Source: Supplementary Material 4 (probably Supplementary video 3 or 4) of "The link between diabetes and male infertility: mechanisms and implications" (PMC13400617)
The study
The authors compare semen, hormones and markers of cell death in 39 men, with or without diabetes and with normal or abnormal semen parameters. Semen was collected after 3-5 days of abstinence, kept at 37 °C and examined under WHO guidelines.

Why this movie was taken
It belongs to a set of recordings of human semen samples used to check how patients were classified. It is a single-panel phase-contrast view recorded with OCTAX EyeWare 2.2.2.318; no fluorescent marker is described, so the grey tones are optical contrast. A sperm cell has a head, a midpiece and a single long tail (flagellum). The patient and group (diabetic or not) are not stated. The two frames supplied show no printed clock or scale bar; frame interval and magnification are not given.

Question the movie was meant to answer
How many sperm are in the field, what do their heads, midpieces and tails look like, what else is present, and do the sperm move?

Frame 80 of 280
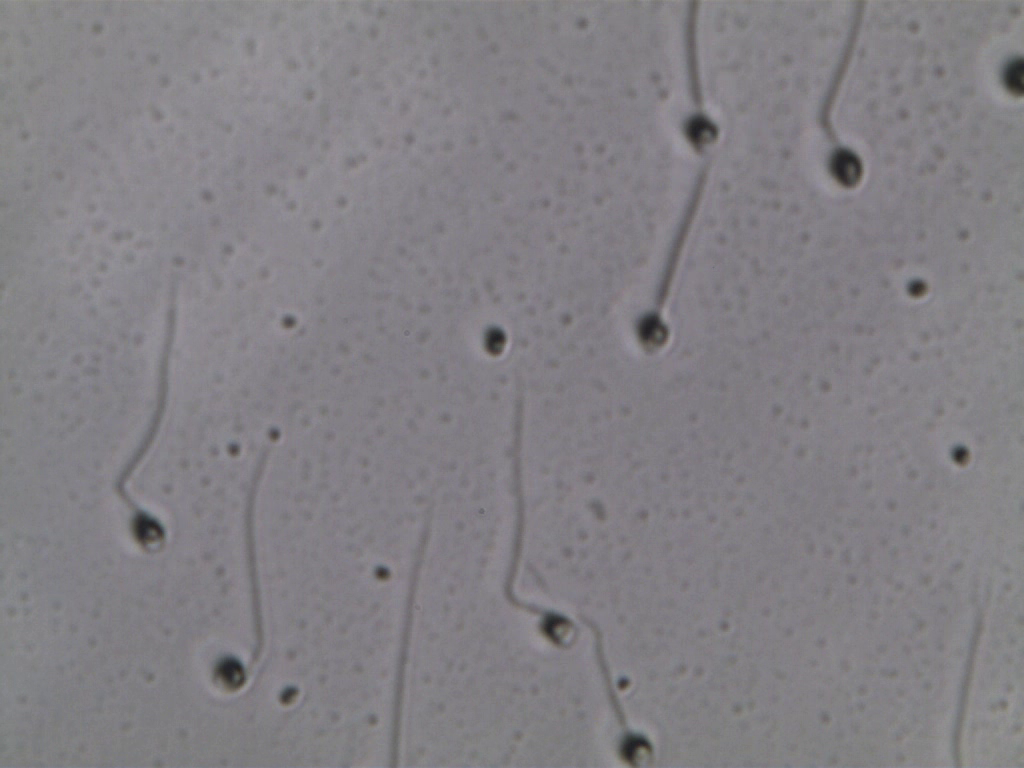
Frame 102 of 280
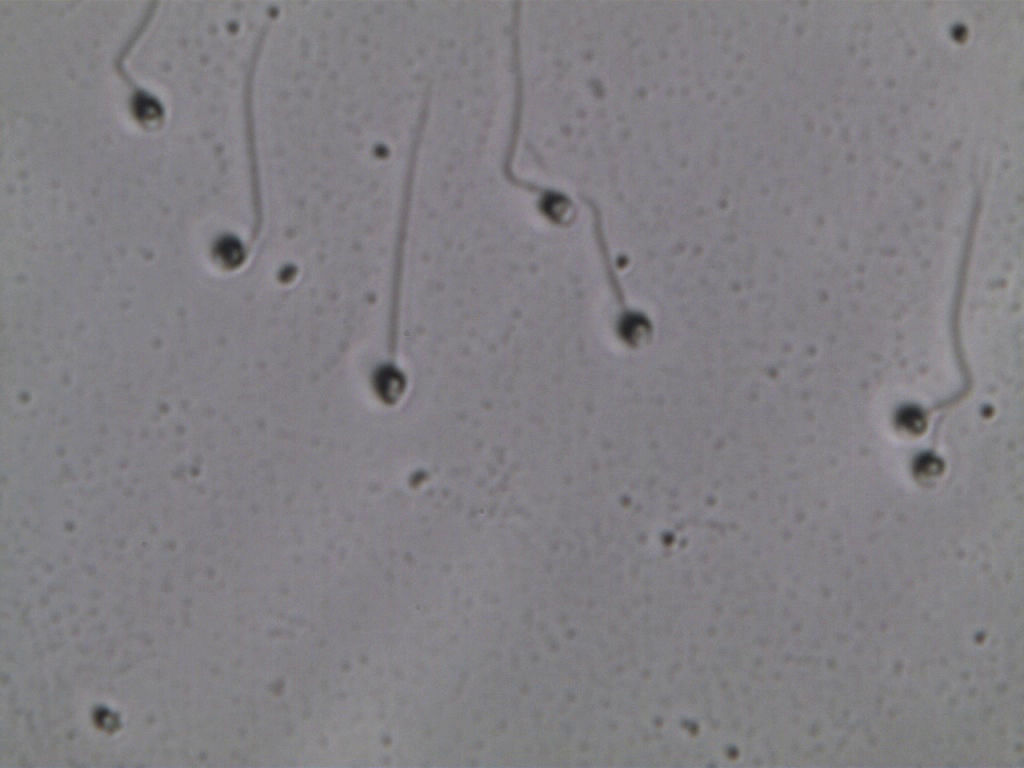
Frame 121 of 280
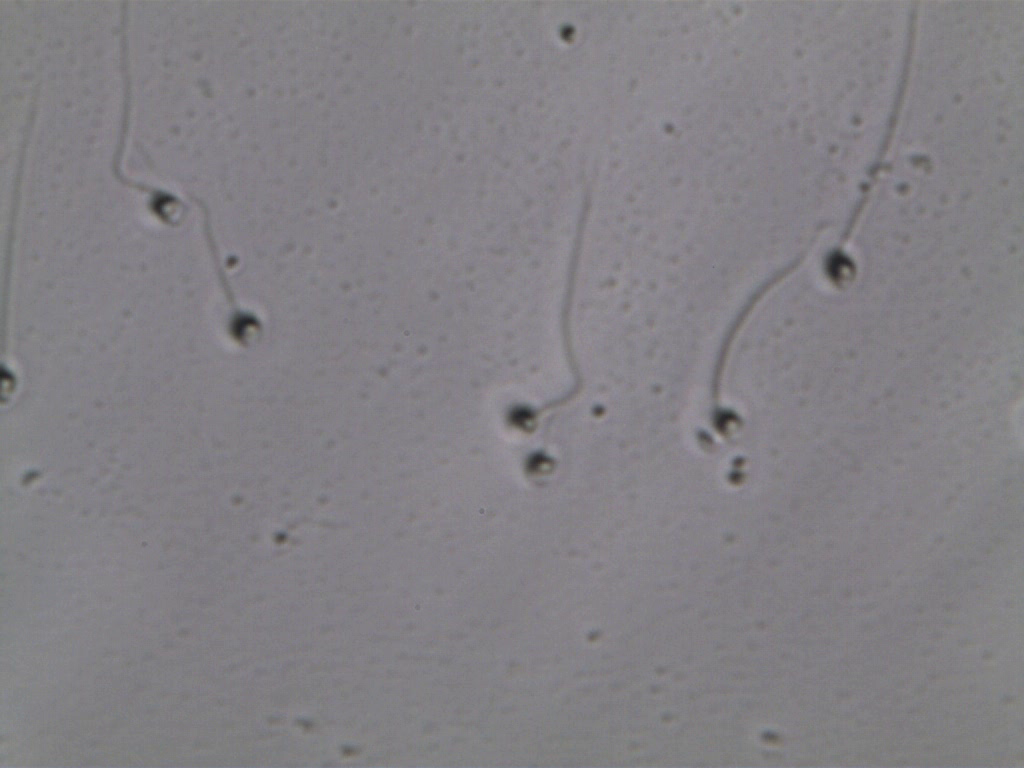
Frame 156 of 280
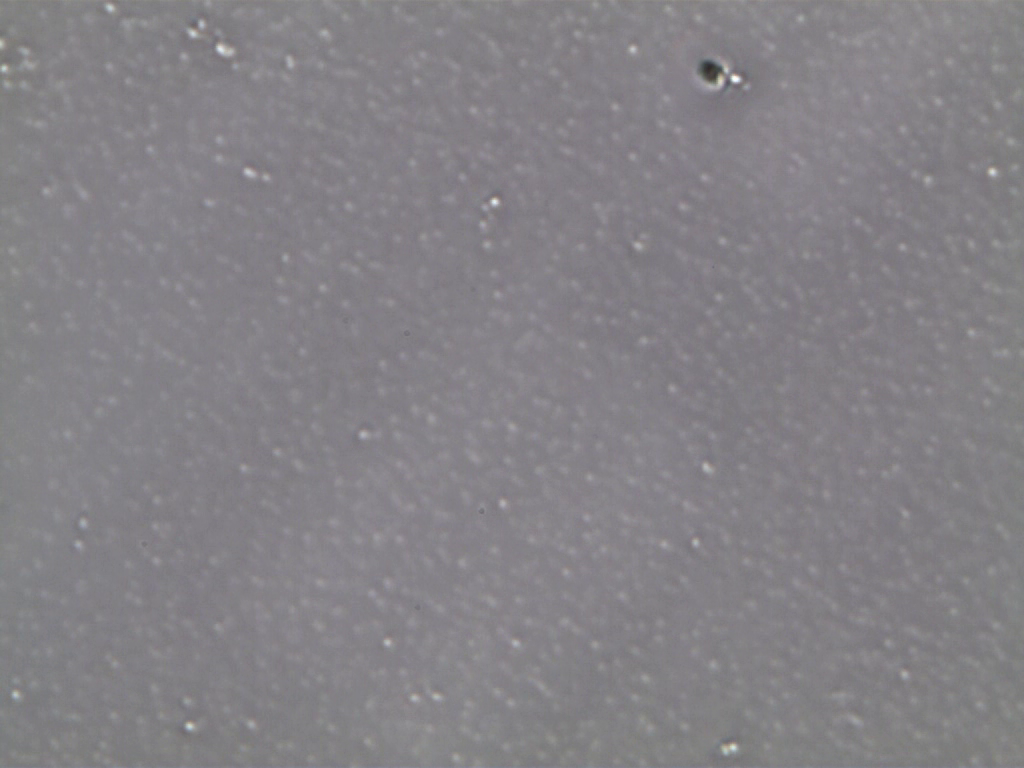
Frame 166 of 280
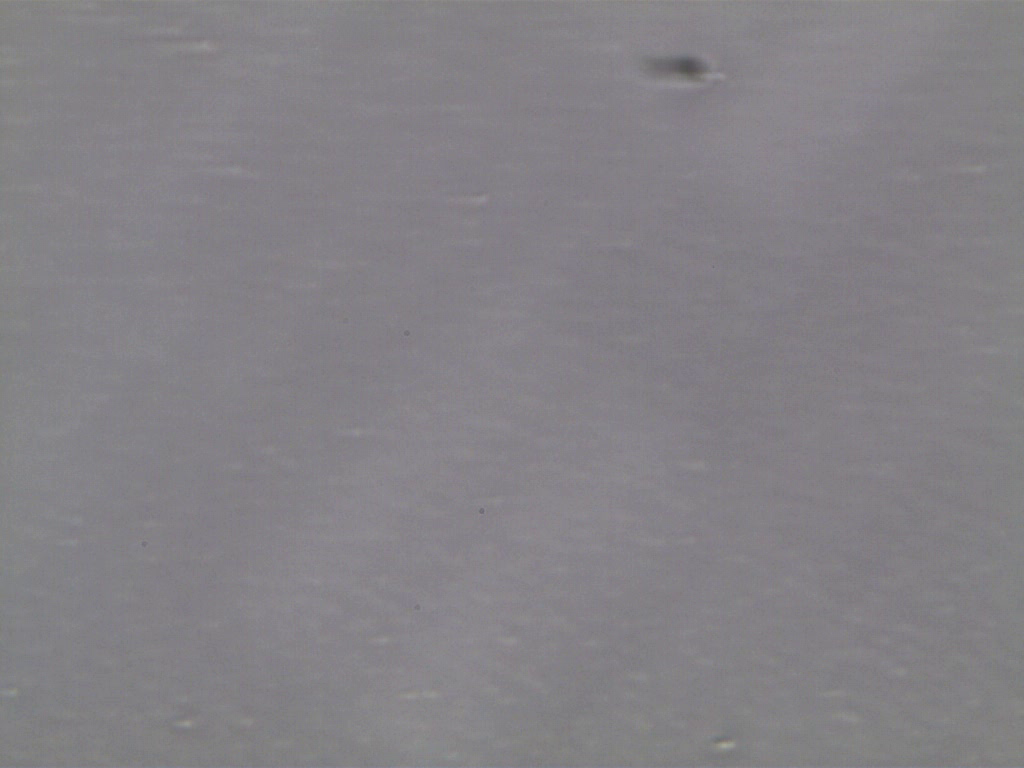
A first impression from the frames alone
Folds may be where a flexible distal tail was turned into the common direction while the head and stiff proximal tail stayed anchored off-axis. Seen: in these cells the short stretch next to the head points off the common direction, to the left in some (80, 202) and to the right in another (102, 121). Beyond the fold, the rest of the tail returns roughly to the direction of its neighbours. Smoothly curved cells mostly have heads already lined up that way. Known: outer dense fibres and the mitochondrial sheath make the proximal flagellum stiffer than the distal part. Inference: the fold angle may record the mismatch between how a head stuck and how fluid later pulled its tail. This would explain folds of both handedness and fixed angles without a shared structural defect, and it adds a mechanism to the notes' 'drag' idea. The pair at 243-280 fits less well, because its distal tail runs obliquely while a neighbour's is near vertical.

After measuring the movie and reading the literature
Stuck sperm tails parallel beyond bent necks
In one man's motionless sperm, the far half of 12 of 13 tails lay within 15 degrees of one another, while only 4 of 13 had the first stretch behind the head in that range; what lined the tails up was not tested.

What turned the tails was not recorded, and the comparison that would decide it, the same sample undisturbed against drawn or dried, cannot be made from these files. What follows is geometry in one man's sample.

A human sperm tail is a tapered elastic rod, stiffer in the midpiece than further out (established knowledge). The first reader saw folded sperm whose base points off-axis while the far tail follows its neighbours, and proposed that fluid turned the flexible part of a tail held by its head.

The observation holds. Of 13 complete tails in the first area, 12 have their distal 45% between 1° and 15° right of vertical; only 4 have the first 20 pixels in that range. The four named cells fold in both directions. The spread is 30.5° over the first 30 pixels and 11.5° beyond 100 (Pitman-Morgan p=0.003, permutation p=0.07). Without two cells that touch other bodies, a post hoc choice, it is 33° against 4°. Several results limit this. Without the three named folds of this area the difference disappears (p at least 0.47), the last 30 pixels alone do not differ significantly from the base, and head-to-tip chords are aligned too. The claim is therefore about folded cells. The pair at 243-280 is an exception. In steady focus the cells are still, while the same measure shows swimming in MOESM2 and MOESM3.

The mechanism is only partly supported. A straight elastic tail clamped off-axis in steady drag should approach the drag direction without crossing it. Of 7 tails with a base more than 40° off, 4 cross by at least 10° (c21, c16, c19, c3) and 3 do not (c1, c13, c22). Two of the crossing cells touch another cell or tail; c16 is the cleanest. This mixed count argues against the simplest drag model in some cells; earlier curvature or surface friction could also explain it. Four folds lie about 4-8 µm along the tail if tails are 50 µm long, which suits a hinge near the end of the midpiece; c22 folds about halfway, which does not.

The pattern was found in 0 of 5 other movies. MOESM3 has no common direction; MOESM5 is equally spread at both ends (hand-read).

The paper reports bent tails as a defect in another video; Fig. 2 and Supplementary Material 1 do not show this field, and mounting of the filmed samples is not described. The nearest paper opened links annulus defects to bent flagella in mice. What remains new is a small measured contrast, useful as a caution when bent tails are counted in stuck sperm.

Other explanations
1) Tails already bent or hinged near the midpiece-principal-piece junction, then combed (about 45% as a contributor). For: four folds at about 4-8 µm; abruptness; annulus loss goes with flagellar bending in mice. Against as sole cause: shared distal direction; c22 bends elsewhere. 2) Sequential sticking, head turning after the tail was held (about 30%). For: crossing in 4 of 7. Against: 3 of 7 do not cross; overshoot against base deviation is Spearman 0.84 in 11 selected cells but 0.49, p=0.066, in all 15; no sequence recorded. 3) Contact with neighbours or debris (about 20%, for particular cells). For: c5, c13, c19, c21, c24 touch other bodies. Against: c3, c16, c22 are isolated. 4) Cells aligned by swimming or settling before they stopped, with ordinary bent tails (about 20%). For: head-to-tip chords are aligned too (SD 9.0°). Against: bases are not aligned. 5) Tracing error (<5%): overlays and crops show the folds. 6) Coupling: fold = distal minus proximal, so 'fold equals head deviation' is nearly forced; given no weight. The rivals are not exclusive, so percentages do not add to 100.

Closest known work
Nearest opened: PMC4645475 (annulus defects in asthenozoospermia; passages read). Same: in mutant mice, annulus loss goes with a bent flagellum. Differs: structural cause, no orientation. PMC4804285 (human sperm rheotaxis, a passive physical process): opened by word search for immotile, dead, tethered, stuck, anchor, no match; abstract seen. Same: passive orientation by flow. Differs: swimming sperm. Not opened, abstracts only: PMC4031982 (rheotaxis), PMC3566866 (DNA combing by a dragged droplet). Left as new: only the measured contrast between base and distal direction in 13 still sperm of one sample. Searches at checks gave no such measurement, in openly licensed titles and abstracts only; older andrology texts on smear artefacts were not reachable.

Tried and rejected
Fold angle against head deviation: rejected as near-circular. Temporal SD at frames 104-113 looked like motion but is a focus change. One long tail from c20 under c19's head to the upper tip: about 430 px against the usual 250-300, and a faint separate tip is visible, so c19's tail was treated as its own (inference). c6/second-head and c9/c10 tails left out as ambiguous. First statistics script failed, rerun at a check. The overshoot search window (120 px) misses c22's fold. Leaving out c5 and c13, and the overshoot correlation, are post hoc.

